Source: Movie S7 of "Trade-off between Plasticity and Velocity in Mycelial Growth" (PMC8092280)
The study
The authors grow several species of filamentous fungi in PDMS microfluidic devices with channels 1 µm wide (narrower than the hyphae) and 50 or 100 µm long. They film hyphal tips at the channels to study how cell polarity and growth rate relate.

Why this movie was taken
It adds two species already known to elongate relatively fast, Rhizopus oryzae and a Coprinopsis cinerea dikaryon, to the comparison. The caption lists R. oryzae first (total 15 h), then C. cinerea (total 24 h), both every 10 min. The clips appear to follow one another, so the view and clock change; the last frame reads 23:51, which fits C. cinerea. Where the clips change is not stated, and the file has more frames than the stated intervals predict. The images look like transmitted light; no fluorescent marker is mentioned for this movie. Minimal medium is pumped in slowly; the stage is at 30°C. Scale bar 50 µm.

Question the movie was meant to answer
How do the hyphae of each species grow and what shape do they take before, inside and beyond the narrow channels?

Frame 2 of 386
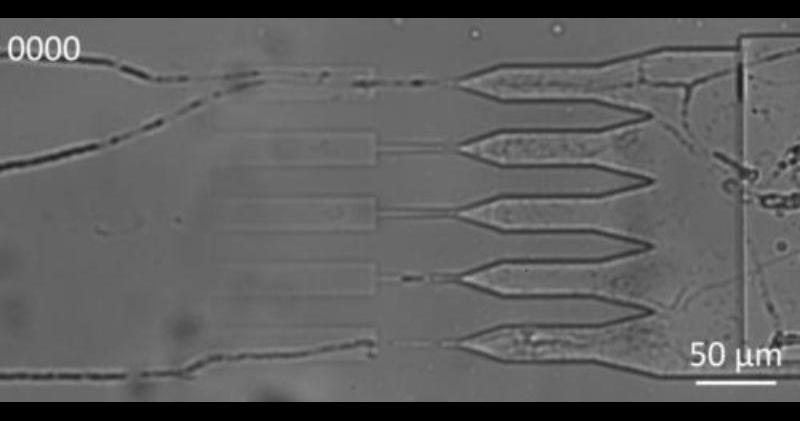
A hypha is a walled tube that elongates only at its tip. Motors carry secretory vesicles forward along the cytoskeleton to deliver membrane and wall-building enzymes, while turgor stretches the newly made, still soft apical wall. Polarity factors keep this delivery focused on one small dome. The title card just before this frame names *Rhizopus oryzae*, a fast-growing mucoromycete; hyphae of this group are generally not divided into compartments (PMC7138781), so cytoplasm from a long stretch behind can feed each tip. The device forces tips through 1 µm channels, here about 53 µm long. It asks whether a tip squeezed well below its normal width can keep vesicle supply and wall expansion in balance, and regain one axis of growth and a tubular shape on leaving.

At time zero the fungus has already colonised both sides. Thin, branched hyphae cross the chamber in front of the funnels, one forking beside a dividing wall, while filaments about 4 µm wide lie beyond the top and bottom channels. The second and third channels look empty; the fourth holds a short dark segment that could be hypha or trapped material. The broken, dark contents of several filaments may mean vacuolated or old compartments. One frame cannot show which tips are growing, or in which direction.

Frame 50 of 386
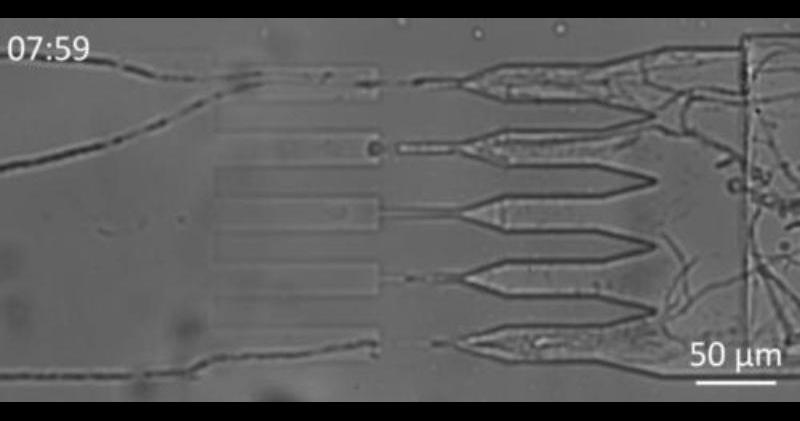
One hypha has now pushed through the second channel, growing from the colonised chamber toward the far side, and its tip appears to have rounded up on leaving. It runs along the wall of the second funnel, and the channel fills progressively from about 04:00. By 07:59 a round body about 8–10 µm across sits at the exit, much wider than the 1 µm bore. A focused tip should resume as a tube; a sphere suggests that vesicle delivery has spread around the surface, so turgor expands the wall in all directions. This could be a brief pause before polarity recovers or a lasting loss of it. The crossing takes hours, roughly 10–20 µm per hour, slow for a fast-growing species, so confinement probably limits extension.

The older filaments beyond the top and bottom channels do not lengthen in eight hours and are probably inactive. Behind the channels the colony keeps branching: a short side branch forms near the chamber wall after 05:19, and new hyphae reach the lower funnels by 07:59.

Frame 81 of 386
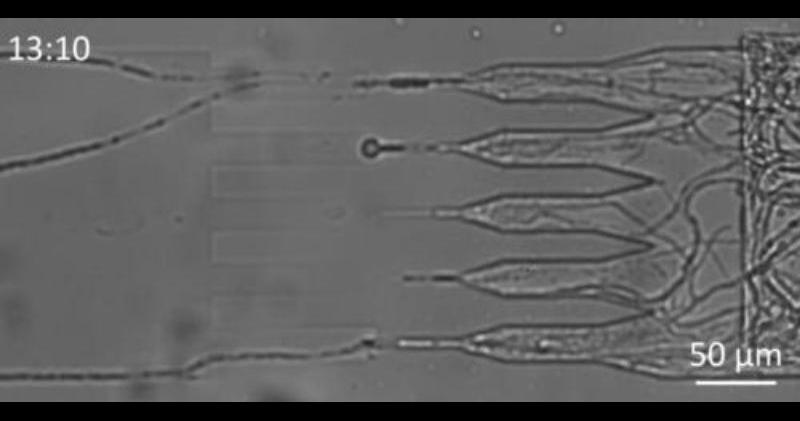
The tip beyond the second channel appears to have lost its growth axis: five hours on, its round body has enlarged only slightly, to roughly 12 µm, and has produced no tube. That favours lasting depolarisation over a brief pause. Vesicle delivery is probably no longer focused on one patch of wall, though why growth also stalled is unclear. The neck behind the sphere darkens from about 09:50, just as contents in the top channel do, perhaps as cytoplasm condenses or a seal forms, though focus shifts too.

In open space the colony grows roughly ten times faster than in the channels. The short branch noted before extends about 30 µm in 50 minutes, then speeds up to some 70–130 µm per hour and enters the third funnel by about 09:40; a hypha in the reservoir behind runs at about 120 µm per hour. In the bottom channel, by contrast, a dark front, either a hyphal tip or old material pushed ahead of one, advances only about 9 µm per hour and nears the exit by 12:19. Another hypha advances beside the old filament in the top channel and halts just short of the exit by about 09:40. This supports confinement, rather than general exhaustion, as the brake. New hyphae also seem to be entering the third and fourth channels by 13:10.

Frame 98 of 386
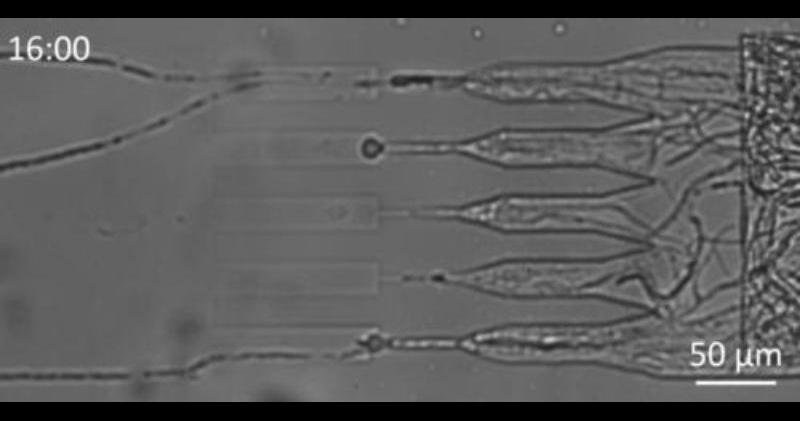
A second tip now appears to lose its axis on leaving confinement. The hypha in the bottom channel emerges around 13:40, beside the old filament, and forms an irregular swelling that is rounder and about 10 µm wide by 16:00. The second channel's sphere still sends out no tube, although fresh hyphal contents advance about 30 µm along the channel behind it and reach its neck by about 16:00. So renewed supply does not by itself restore a growth site, and weak polarity recovery looks repeatable. The third channel's hypha advances too, at only about 5 µm per hour. In the fourth, the inner dark block shortens from the rear as pale hypha fills in behind it, which fits a tip pressing on trapped material.

Unconfined growth is faltering too. A new hypha crosses roughly 30 µm of chamber by 14:10, then nearly stops. The hypha crossing toward the fourth funnel develops a clear gap by 14:30, while its far end darkens and arches. Its cytoplasm has probably withdrawn or vacuolated there. Confinement may therefore not be the only brake: ageing or local nutrient limits could contribute.

The clock has now passed the 15 h given for *R. oryzae* in the same view, so the stated duration does not describe this clip.

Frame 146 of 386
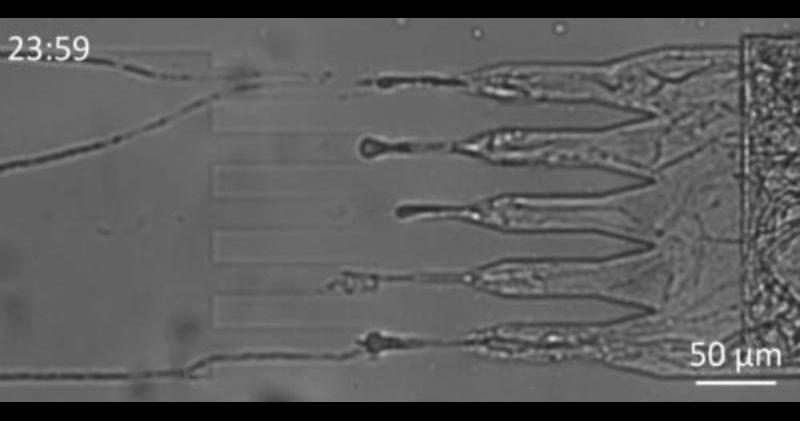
The fourth channel's hypha now appears to burst as it reaches the exit. From 17:19 it pushes old dark fragments outward about 38 µm, roughly 6 µm per hour, and fills the channel behind them. Then, between 23:29 and 23:39, a lumpy, beaded mass appears beyond the exit, the bright filling of the channel collapses, and nothing there moves again. A tip advancing about 1 µm per ten minutes cannot build that mass in one step, so its contents were probably expelled. Turgor had perhaps stretched a soft apical wall faster than synthesis could reinforce it.

The third channel's hypha halts about 12 µm short of its exit by about 17:20, after creeping some 40 µm at 7 µm per hour. Its contents then darken, partly with a focus shift, and its club end looks wider than the nominal bore, perhaps because turgor bulges the elastic PDMS. The second swelling becomes a pear about 16 µm long, yet neither it nor the bottom one makes a tube, which strengthens the case for lasting polarity loss.

Behind them, many chamber hyphae turn pale or beaded, and the arched one nearly disappears, suggesting vacuolation or lysis, though focus may contribute. Yet a dark branched hypha appears near the uppermost funnel, so growth is now patchy.

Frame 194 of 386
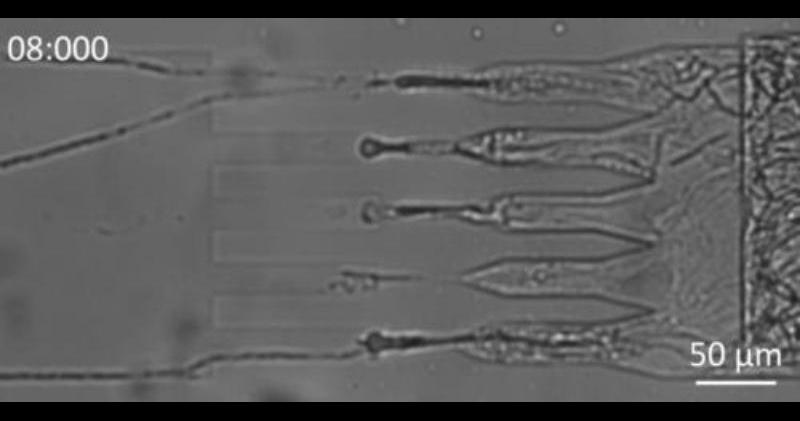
A third emerging tip now rounds up after confinement. The hypha stalled in the third channel advances the last 15–20 µm, narrowing as it nears the exit by 02:39, and by 03:59 has a round body about 10 µm across outside. This body then barely enlarges and forms no tube, as with the second and bottom swellings, so loss of a focused growth site looks repeatable. The new sphere is pale, with a gap before the dark contents behind it, perhaps because a vacuole fills it or cytoplasm has withdrawn.

Dense contents accumulate behind the bottom swelling, yet it does not expand, so supply alone does not restore polarity. In the top channel, the dark contents shift back about 8 µm, about 5 µm of it between 05:09 and 05:59. The old far-side filament slides the same distance while the neighbouring swellings stay put, so hypha and filament are probably one connected strand being drawn bodily toward the colony, rather than cytoplasm retracting inside a fixed wall. What pulls it is not shown; shrinkage of the mycelium behind is possible. The burst fourth hypha fades from its entrance between 01:00 and 01:20, as its remaining cytoplasm is probably lost. Branching near the uppermost funnel continues.

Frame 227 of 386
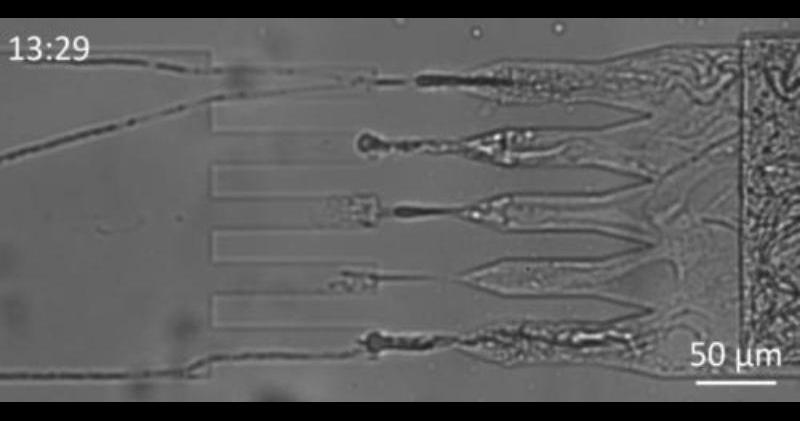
The third hypha beyond confinement now seems to rupture after further swelling. Bright material passes through its neck into the pale end from about 08:30, and the smooth outline breaks up by 09:30; the granular body grows lobed and larger until about 11:00, and by 13:29 a loose cloud about 40 µm long fills the exit corridor with no clear outline. The dark contents in the channel hold their position throughout, about 10 µm from the exit, so they are probably sealed off from the leak, though neither plug nor septum is visible. Probably turgor stretched a wall that diffuse synthesis could not reinforce fast enough. This failure takes hours, unlike the fourth channel's abrupt one. My earlier reading that this body barely enlarges held only until about 08:30.

The second and bottom swellings stay intact without tubes, though the second's contents become beaded. The top channel's dark contents slip back another 14 µm, about 2.5 µm per hour, again together with the old far-side filament, so the whole strand is still being drawn toward the colony. One chamber hypha extends to a dividing wall by about 10:00, but many others pale, partly because focus shifts.

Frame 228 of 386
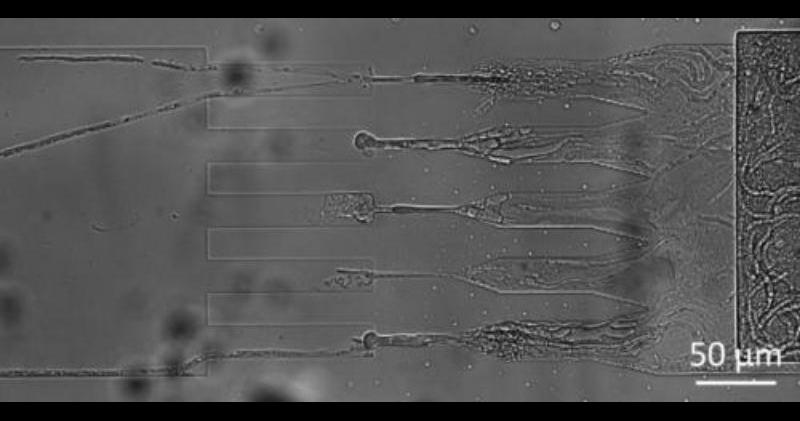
The colony's arrangement looks unchanged: no swelling has produced a tube and no new tip has crossed. The whole view sharpens at once and the clock is gone, so the focus has changed and I read no growth rate or sudden event from this step.

The sharper focus does test earlier readings. The second and bottom swellings have smooth, round outlines, supporting intact walls that expanded without a growth axis. The third hypha's material remains granular beyond the exit, filling the corridor width with a fairly distinct far edge; this fits spilled cytoplasm held between the walls, though a thin-walled, collapsed swelling is possible. The fourth exit holds small round bodies beside a thin filament, consistent with contents spilled when that tip burst beside the fragments it had pushed out.

Gaps in the far-side filaments persist, so their fragmentation is real, probably vacuolation or cytoplasmic loss. The second channel's contents now look more continuous, so the beading I described there was at least partly defocus. Dense hyphae still pack several funnels, but one image cannot show whether they are alive.

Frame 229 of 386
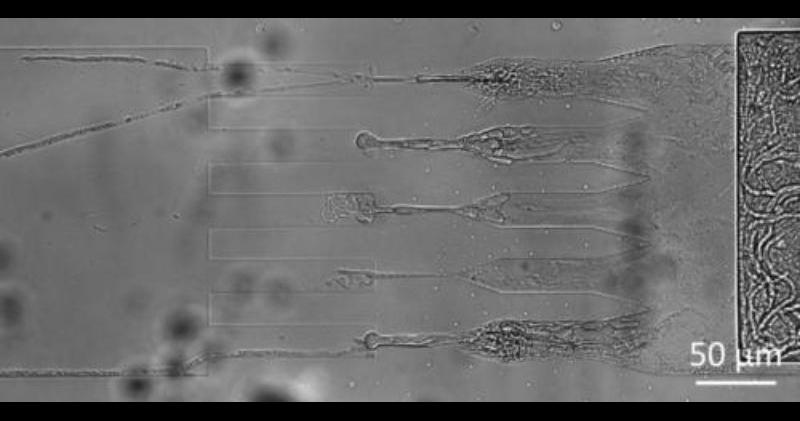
The fungus shows no clear growth response in this step: the second and bottom swellings keep their size and round outline without a tube, and no new tip leaves a channel. The missing clock and simultaneous focus change suggest another focal plane, although the elapsed time is unknown.

Chamber hyphae that were visible a frame ago nearly vanish together, while thick, looping hyphae in the deeper reservoir behind them sharpen. Such a uniform loss is unlikely to be lysis, so I gave too much weight to vacuolation or lysis when chamber hyphae paled earlier. The third hypha's material now looks coarser, with an irregular, rounded far margin. That leaves open both spilled cytoplasm and a collapsed, thin-walled swelling.

The gaps in the far-side filaments persist at this focus too, supporting real loss or vacuolation of cytoplasm there. The reservoir network could still supply the confined tips, but its viability cannot be judged here.

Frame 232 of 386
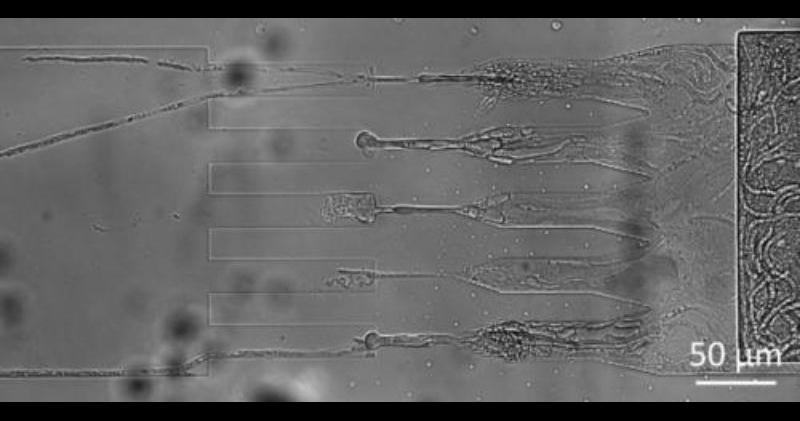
The colony's tips appear to be in arrest at the channels: the second and bottom swellings keep their size and smooth outline, neither sends out a tube, and no other tip emerges. Time is passing, however, even without a clock: the top channel's dark contents and the old far-side filament have slid another 2 µm or so toward the colony, while the swellings have not moved. At the earlier 2.5 µm per hour that would take under an hour, so this stasis is real but covers only a short span.

The chamber hyphae that seemed to vanish return in the same places, including the looping bundle behind the uppermost funnel and the strand reaching a dividing wall. They come and go as focus shifts, so at least their walls persist. This confirms that paling alone was poor evidence for lysis, though intact walls do not prove living cytoplasm. Those loops probably record growth along and around the chamber walls and neighbouring hyphae.

The third hypha's granular material stays beyond its exit without spreading. That argues against continuing leakage, but not against an earlier rupture or a collapsed swelling. The break in the upper far-side filament also persists, consistent with an old, inactive hypha that has lost cytoplasm there.

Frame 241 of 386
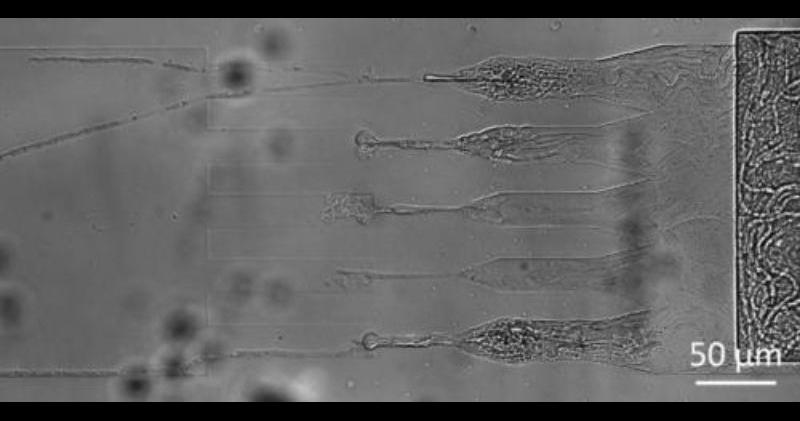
The tips show no resolvable growth here: no new one leaves a channel, and neither the second nor the bottom swelling, still about 12 and 10 µm wide, makes a tube. These frames do span time, because the top channel's strand keeps moving. Its dense contents end in a sharp, blunt edge that has drawn back another 3–4 µm, to about 32 µm from the exit, and the old far-side filament has slid with it. At the earlier 2.5 µm per hour that is somewhat over an hour, so the swellings have stayed without a growth axis for at least that long.

The blunt edge may be a septum or plug, though neither is resolved. The second hypha's contents look beaded again after appearing continuous, and curved chamber hyphae come and go with focus, so neither change should be read as vacuolation or lysis. The third hypha's granular material keeps its extent, again giving no sign of continuing leakage. Hyphae remain densely packed in the top, second and bottom funnels, so the stalled channels are not short of hyphae behind them, although their viability is unknown.

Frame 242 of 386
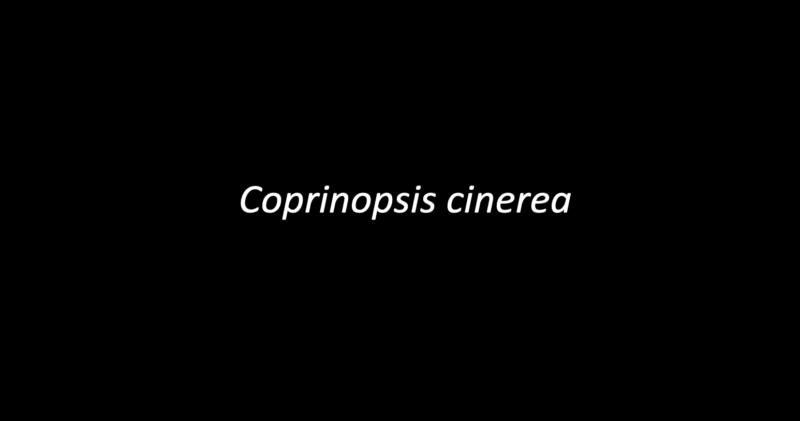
No hypha is visible here: a title card naming *Coprinopsis cinerea* separates the clips, just as a card naming *Rhizopus oryzae* opened the first. The first clip's clock ran well past the stated 15 h.

The change of species changes what can be expected of a confined tip. Hyphae of mucoromycetes such as *R. oryzae* are generally not divided into compartments (PMC7138781), so a long shared cytoplasm could have fed each confined tip. Yet the second and bottom swellings never made a tube, the fourth tip probably burst abruptly and the third probably failed slowly. Abundant supply and turgor without a focused growth site would fit that outcome. The blunt edge in the top channel is more likely a plug or a late-formed septum than a regular cross-wall, but this is a guess.

The dikaryon coming next is known to lay down septa with clamp cells as its paired nuclei divide (PMC10287680). Its septa could limit losses if a tip bursts; whether its tips keep their polarity remains to be seen.

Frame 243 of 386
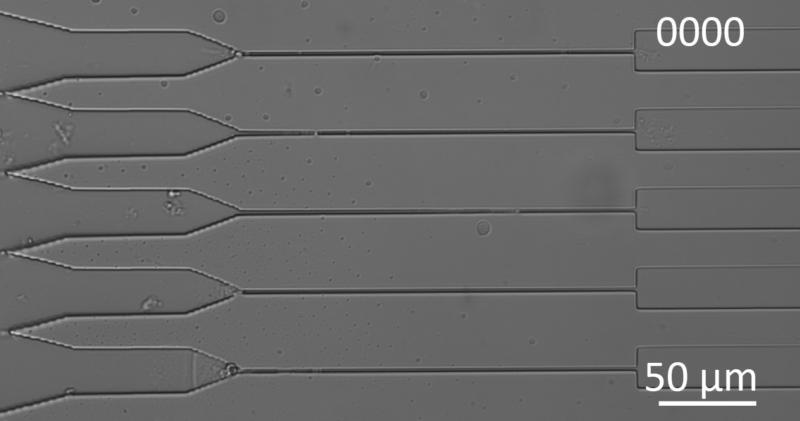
The *C. cinerea* dikaryon has not yet visibly reached this part of the device at time zero: no hypha can be made out in the funnels, channels or exit corridors. Unlike the *R. oryzae* clip, which began with both sides colonised, this one should let each later hypha be followed from its arrival, its free growth rate compared with its rate under confinement.

The tips will also face a longer test. By the scale bar these channels run about 200 µm, roughly four times those before and beyond the stated 50 or 100 µm, so the scale or the design needs caution. A longer squeeze means vesicles and cytoplasm must be moved through more narrow tube to feed the tip.

Small granular clumps in the funnels and at two exits, and a rounded body at the bottom channel's mouth, are probably debris or bubbles. The breaks within the second and third channels have no clear hyphal outline and may be trapped air or residue. I would not count any as growth unless they advance.

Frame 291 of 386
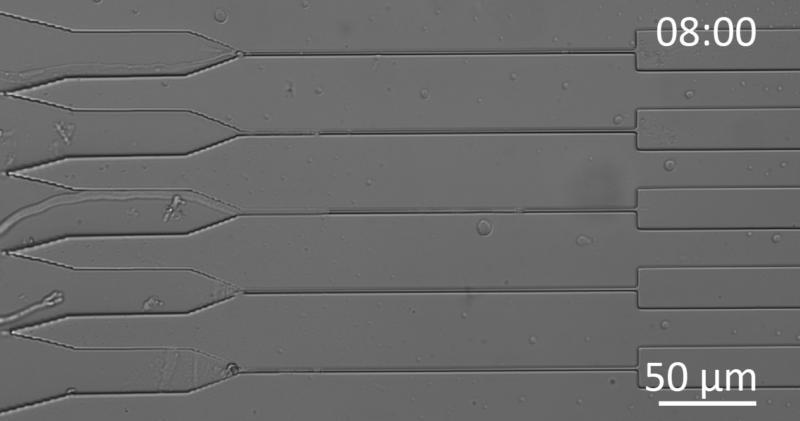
The dikaryon has now arrived, and its leading hyphae extend about three times faster in open space than the fastest *R. oryzae* hyphae. The third funnel is still empty at 07:30. By 07:40 a hypha about 5 µm wide has bent onto its wall, and ten minutes later it is at the channel mouth, some 65 µm farther on, or about 400 µm per hour. Another in the top funnel gains about 40 µm in the same ten minutes. Such speed needs concentrated vesicle delivery at the tip, and the smooth tubular shape shows one stable growth axis.

The squeeze does not stop the third-channel tip: between 07:50 and 08:00 its front runs about 45 µm into the bore, roughly 270 µm per hour, so entry costs it perhaps a third of its speed. The top-funnel hypha has reached its channel mouth but shows no entry yet.

The hypha entering the fourth funnel behaves differently: it advances only about 10 µm per hour until around 05:20, then stalls with a knobby, branched end. Its axis has perhaps split before any squeeze.

Clumps in the funnels and at the exits have not grown so far; the third funnel's is merely pushed off the wall as the hypha passes.

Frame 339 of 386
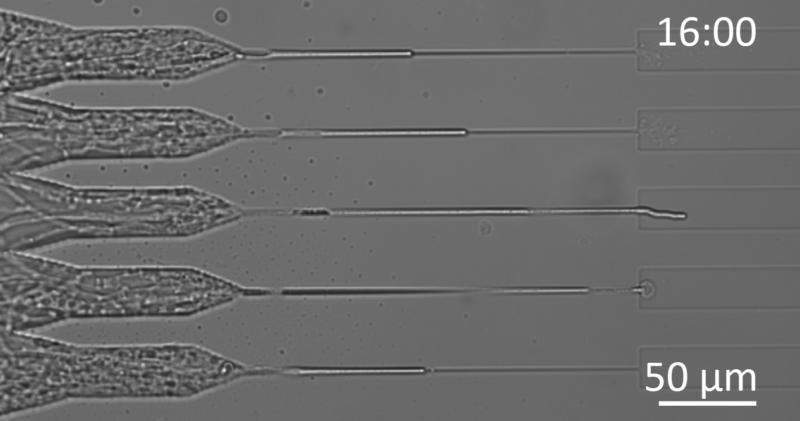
The dikaryon's third-channel hypha keeps its growth axis through confinement, but not its speed. It runs about 145 µm of the bore by 08:20 at roughly 300 µm per hour, pauses where a small break marked the channel from the start, then covers the last 55 µm at about 60 µm per hour. It emerges at 09:40 as a slim, slightly kinked tube, unlike the *R. oryzae* swellings, reaches about 26 µm by 10:00 and stops.

Hyphae enter the top, second and bottom channels at 09:30–09:40, advance at about 135–195 µm per hour, and all halt at roughly 90–115 µm by 10:00–10:10; the fourth stalls about 20 µm in at 09:30. Arrest at different depths but within ten minutes of the tube suggests a shared cause rather than a limit of channel length. It is not general exhaustion, because hyphae go on packing the funnels until about 13:00.

At 15:30 the fourth channel changes in a single ten-minute step: material appears far ahead of its stalled front, with a round body about 8 µm wide at the exit, 185 µm away. No tip here grows that fast, so the tip probably burst and shot its contents along the bore, though drawn-in fluid is possible. The third funnel's clump extends a process from about 08:00, so I was probably wrong to call it debris.

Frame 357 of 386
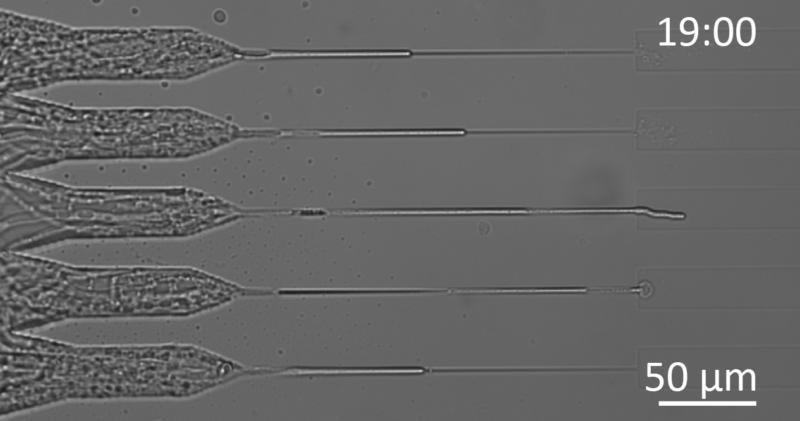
The dikaryon's channel hyphae remain arrested, but arrest has not cost the emerged one its shape. More than nine hours after leaving the third channel, it is still a slim tube about 26 µm long, neither extending nor swelling. Its apical wall has probably hardened once vesicle delivery fell, so turgor cannot inflate it; lower turgor would do the same. Growth can therefore stop without the rounding seen in *R. oryzae*.

The fronts in the top, second and bottom channels do not move either, so a long-lasting block is likelier than a pause. In the fourth, the body at the exit stays about 8 µm wide and makes no tube, as expected of expelled contents rather than a growing tip, and the contents fade near the entrance, which fits a hypha that has lost cytoplasm, although focus shifts too.

Hyphae in the third and fourth funnels show short cross-lines, clearest from 18:00 as focus sharpens. These may be septa, short branches or fusion bridges, and need not be new. No fresh tip enters a channel despite the dense supply behind.

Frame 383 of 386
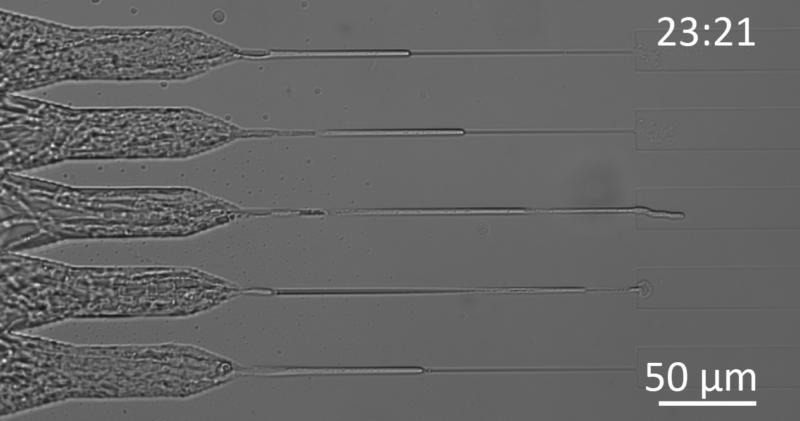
The dikaryon's confined tips stay arrested for another four hours. The fronts in the top, second and bottom channels hold their positions, and the tube beyond the third channel neither lengthens nor swells, so its narrow shape has now persisted for more than 13 hours after emergence. This further separates stopping from loss of shape in *C. cinerea*. In the fourth, the exit body also keeps its size and makes no tube, still fitting contents expelled by a burst tip.

The mycelium behind may still be adding hyphae: crossing strands become clear at the back of the third funnel by 21:10 and remain, although focus shifts too. Its channel entrance also gains dark, beaded contents by 23:21, perhaps a later hypha pressing into the mouth or displaced cytoplasm; none advances far.

Cross-lines in the fourth funnel reappear at the same places as focus changes, fitting fixed septa or bridges rather than growing branches. Whether the tips lack supply, turgor or a growth signal remains unresolved.

